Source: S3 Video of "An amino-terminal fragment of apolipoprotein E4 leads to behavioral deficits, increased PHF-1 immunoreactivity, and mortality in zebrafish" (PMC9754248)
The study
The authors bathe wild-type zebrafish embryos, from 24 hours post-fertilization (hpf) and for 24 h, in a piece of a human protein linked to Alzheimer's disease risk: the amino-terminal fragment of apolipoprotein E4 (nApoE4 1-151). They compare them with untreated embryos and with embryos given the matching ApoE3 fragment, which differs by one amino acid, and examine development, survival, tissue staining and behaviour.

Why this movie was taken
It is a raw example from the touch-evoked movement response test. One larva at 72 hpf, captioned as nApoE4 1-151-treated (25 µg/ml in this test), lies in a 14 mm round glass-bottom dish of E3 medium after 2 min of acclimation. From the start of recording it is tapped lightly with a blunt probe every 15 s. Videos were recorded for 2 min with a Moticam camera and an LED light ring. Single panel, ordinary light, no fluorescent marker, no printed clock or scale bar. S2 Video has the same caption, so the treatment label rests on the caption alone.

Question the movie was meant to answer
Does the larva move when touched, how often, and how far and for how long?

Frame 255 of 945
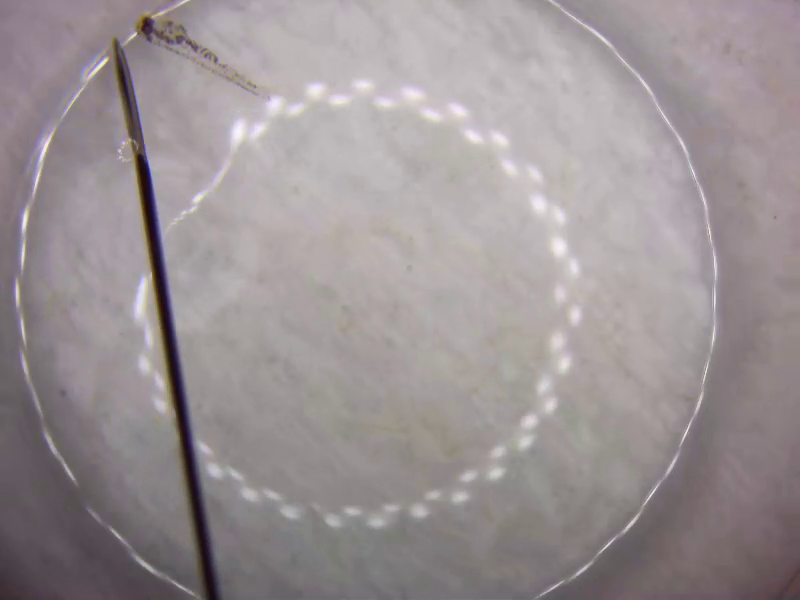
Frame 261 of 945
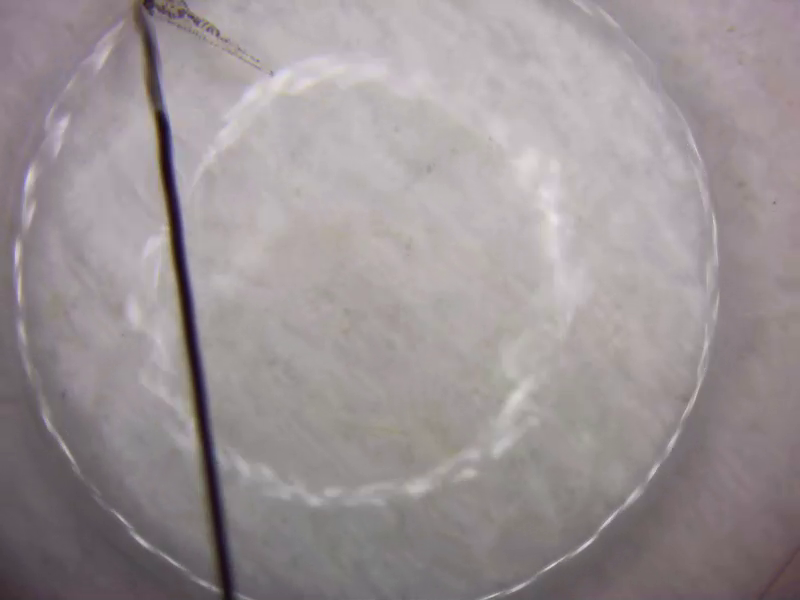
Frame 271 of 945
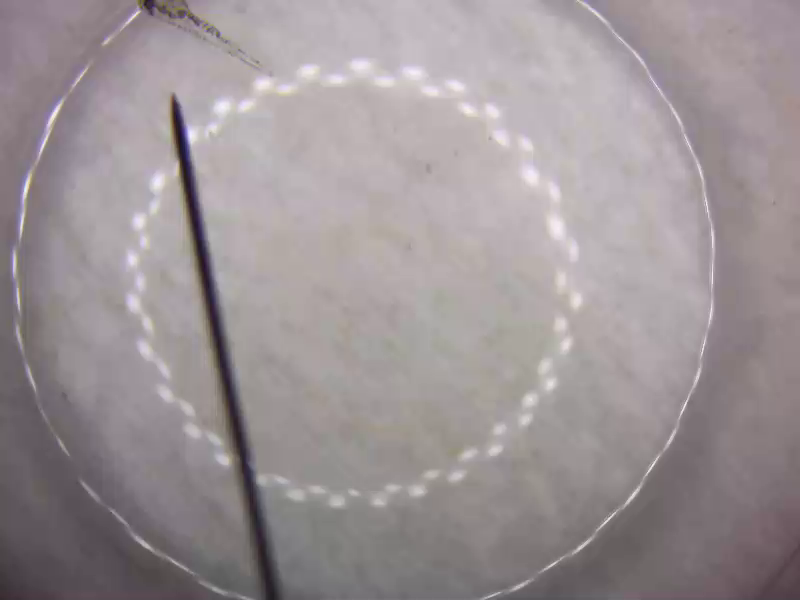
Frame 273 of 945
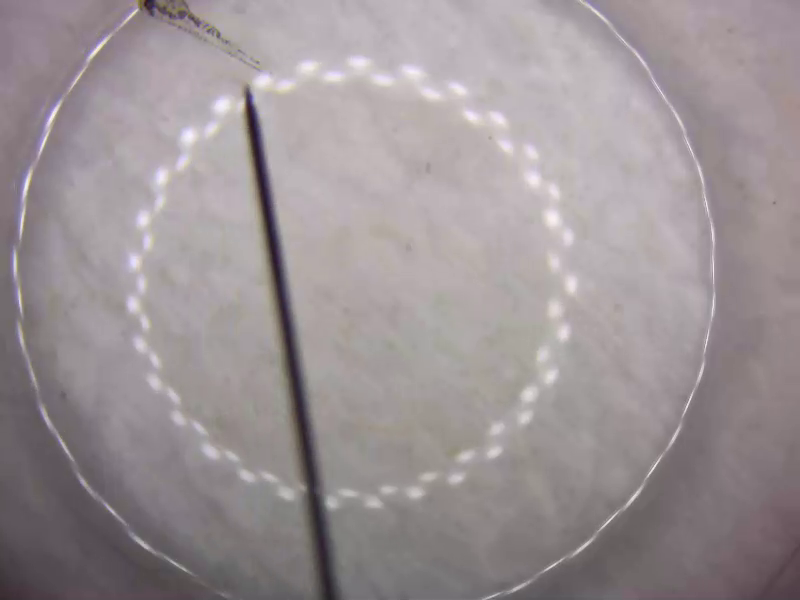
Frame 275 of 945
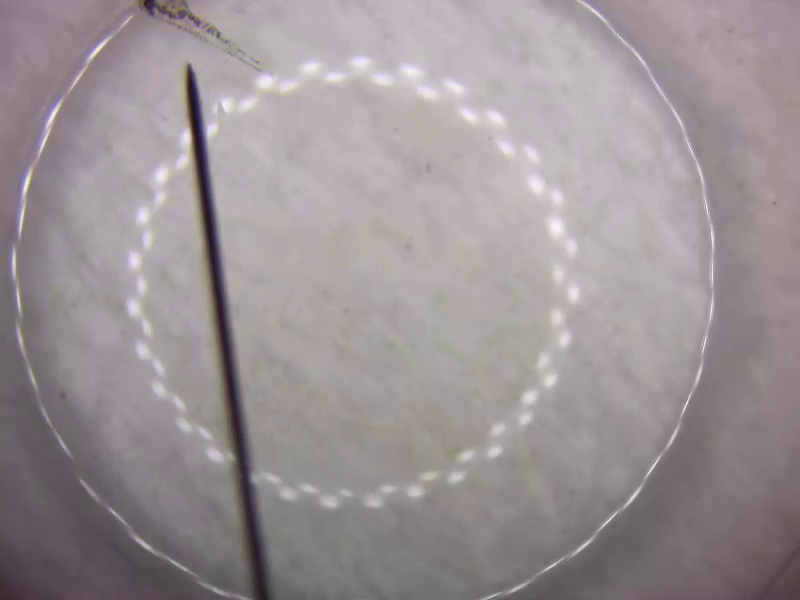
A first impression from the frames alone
All-or-none gating: pressing and dragging the head evokes no escape, yet vigorous escapes come before and after. Seen: the larva launches a full swim at 81-83, does not escape while the probe pulls it about half a body length (285-291) or pushes and pivots its head (483-511), then launches a full swim at 703-705. The response order over five rounds is yes, no, no, yes, yes, with no partial swims visible. Contact in round 3 is nearly certain because the head moves only with the probe. Known: touch receptors favour abrupt deformation, and the Mauthner system has a threshold. Inference: either slow pressure failed to excite trigeminal neurons enough, or the escape threshold rose temporarily. A small twitch could be missed between frames. An nApoE4 contribution cannot be judged from one animal.

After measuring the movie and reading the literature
Larva ignores some head pushes, escapes others
A three-day-old zebrafish larva captioned as treated with an ApoE4 fragment gave no visible escape in two of five touch rounds, although the probe pushed and dragged its head, and swam off in the other three; such missed touches are what the paper's response rate counts, and their cause was not tested.

The cause and any effect of the ApoE4 fragment are untested here: that needs calibrated touches, high-speed video and groups of larvae, and this is three films of three larvae. What can be checked holds. In this larva 2 of 5 touch rounds gave no visible escape. It escapes from a head touch at 81-83. It is pulled by the head at 285-291 and lies still when released, and is pushed and dragged by the head at 489-509 and again lies still. It escapes from a probe along its trunk and tail at 703-705 and from a probe near the head at 841-843, where contact is out of frame. Each failed round moved the head about 90 px, roughly 1.8 mm, and turned the body about 45-50 degrees. One correction: at 255-263 the probe pushes the dish about 37 px with the larva in it, also without response.

"All-or-none" is not shown, because a twitch could fall between decoded frames and the untreated larva shifted slightly before one swim. The slow-pressure explanation is weakened. Horizontal tip steps overlap between failed and successful contacts, and escapes in S3 round 4 and S2 round 3 came during near-still or creeping contact. In its favour, the failed pull in round 2 began slowly and the first successful head touch was quicker; vertical force is invisible.

Failure is common in the other movies. The second treated larva escaped in two of six rounds, three of its four failures being head pushes. The untreated larva escaped in about six of seven, two with contact out of frame. It ignored a tail press at 493-497 and once swam with no probe in view, so some counted responses could be spontaneous. Treated head contacts gave 2/7 escapes and trunk or tail 3/4, not significant.

The paper already reports this at group level: fewer than 50% of touches answered by treated larvae and 90% by controls, not significant. The 5/11 found here agrees. The nearest outside paper opened shows normal escapes and total failures in the same auts2a mutant fish, tied to Mauthner excitability. Touch habituation used 120 pulses, and the second larva failed first and responded later.

Conclusion: real, but ordinary. These are missed touches of the kind the paper counts. The useful addition is a caution: the stimulus varied in site, duration and displacement and included a shove of the dish, so the response count mixes tester and animal.

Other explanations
1. Slow pressure fails and abrupt taps work (about 15%). Against: escapes in S3 R4 and S2 R3 came while the probe was resting or creeping on the trunk/tail, and some failed contacts had larger horizontal steps than R1. For: S3 R2 head contact began with small steps (about 1-15), R1 had 28 at contact, and S2 R3 had a step of 36 just before its escape. Vertical speed and force are invisible, and the slow-contact escapes were not on the head.

2. Head less responsive than trunk/tail (about 25% as a contributor). Treated head contacts 2/7, or 1/6 without S3 R5 whose contact is out of frame; trunk/tail 3/4. Fisher two-sided p about 0.24, or 0.19 (my arithmetic; rounds within a larva are not independent). Against: S3 R1 at the head gave a full escape; S2 R1 at the tail gave none.

3. Temporary rise of threshold or habituation (about 15%). For: both S3 failures follow an escape. Against: S2 starts with two failures, then responds. The published touch habituation used 120 pulses.

4. No real contact (under 5%). Against: the head moves with the probe in both failed rounds.

5. Larva held down by the probe (about 10% as a contributor). For: R2 began at the wall with the probe across the head. Against: it stayed still when released.

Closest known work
PMC9754248 (opened): same assay and movies; reports the lowered response rate. Left over: the round-by-round order, the contact site and the passive drag in these movies.

PMC8503961 (opened, passages; nearest outside paper): auts2a mutant larvae give normal escapes on some trials and total failures on others in the same fish, explained by Mauthner excitability. Wild type responded in nearly 98% of head (otic vesicle) and 76% of tail stimulations. Same: failures and escapes within one larva; wild-type failures to tail stimuli. Differs: calibrated water jets, high-speed video, a mutant.

PMC6449028 (opened, passages): head-touch C-start in 3-4 dpf larvae has a threshold and habituates after 120 pulses. Differs: far more stimuli, restrained larvae.

PMC4904276 (abstract only): site and number of stimulated Rohon-Beard neurons shape turning; not about failure.

What is left as new is a description of two dragged-head rounds in one larva, not a new principle.

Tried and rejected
- Slow versus abrupt contact: horizontal tip steps overlap; vertical force not measurable, so weakened rather than excluded.
- Probe missed the larva: rejected, the head moves with the probe.
- Frame-difference counts locate rounds but cannot separate larva from probe.
- Dish shift by phase correlation gave about zero, probably because fixed background texture dominates; the rim fit found the 37 px shift.
- The tip tracker failed on several overlap frames; values dropped.
- Larva segmentation was partial in R3 and near the frame edge, so those angles and lengths are approximate.
- Frame rate not recovered; rounds about 140-225 frames apart are irregular.

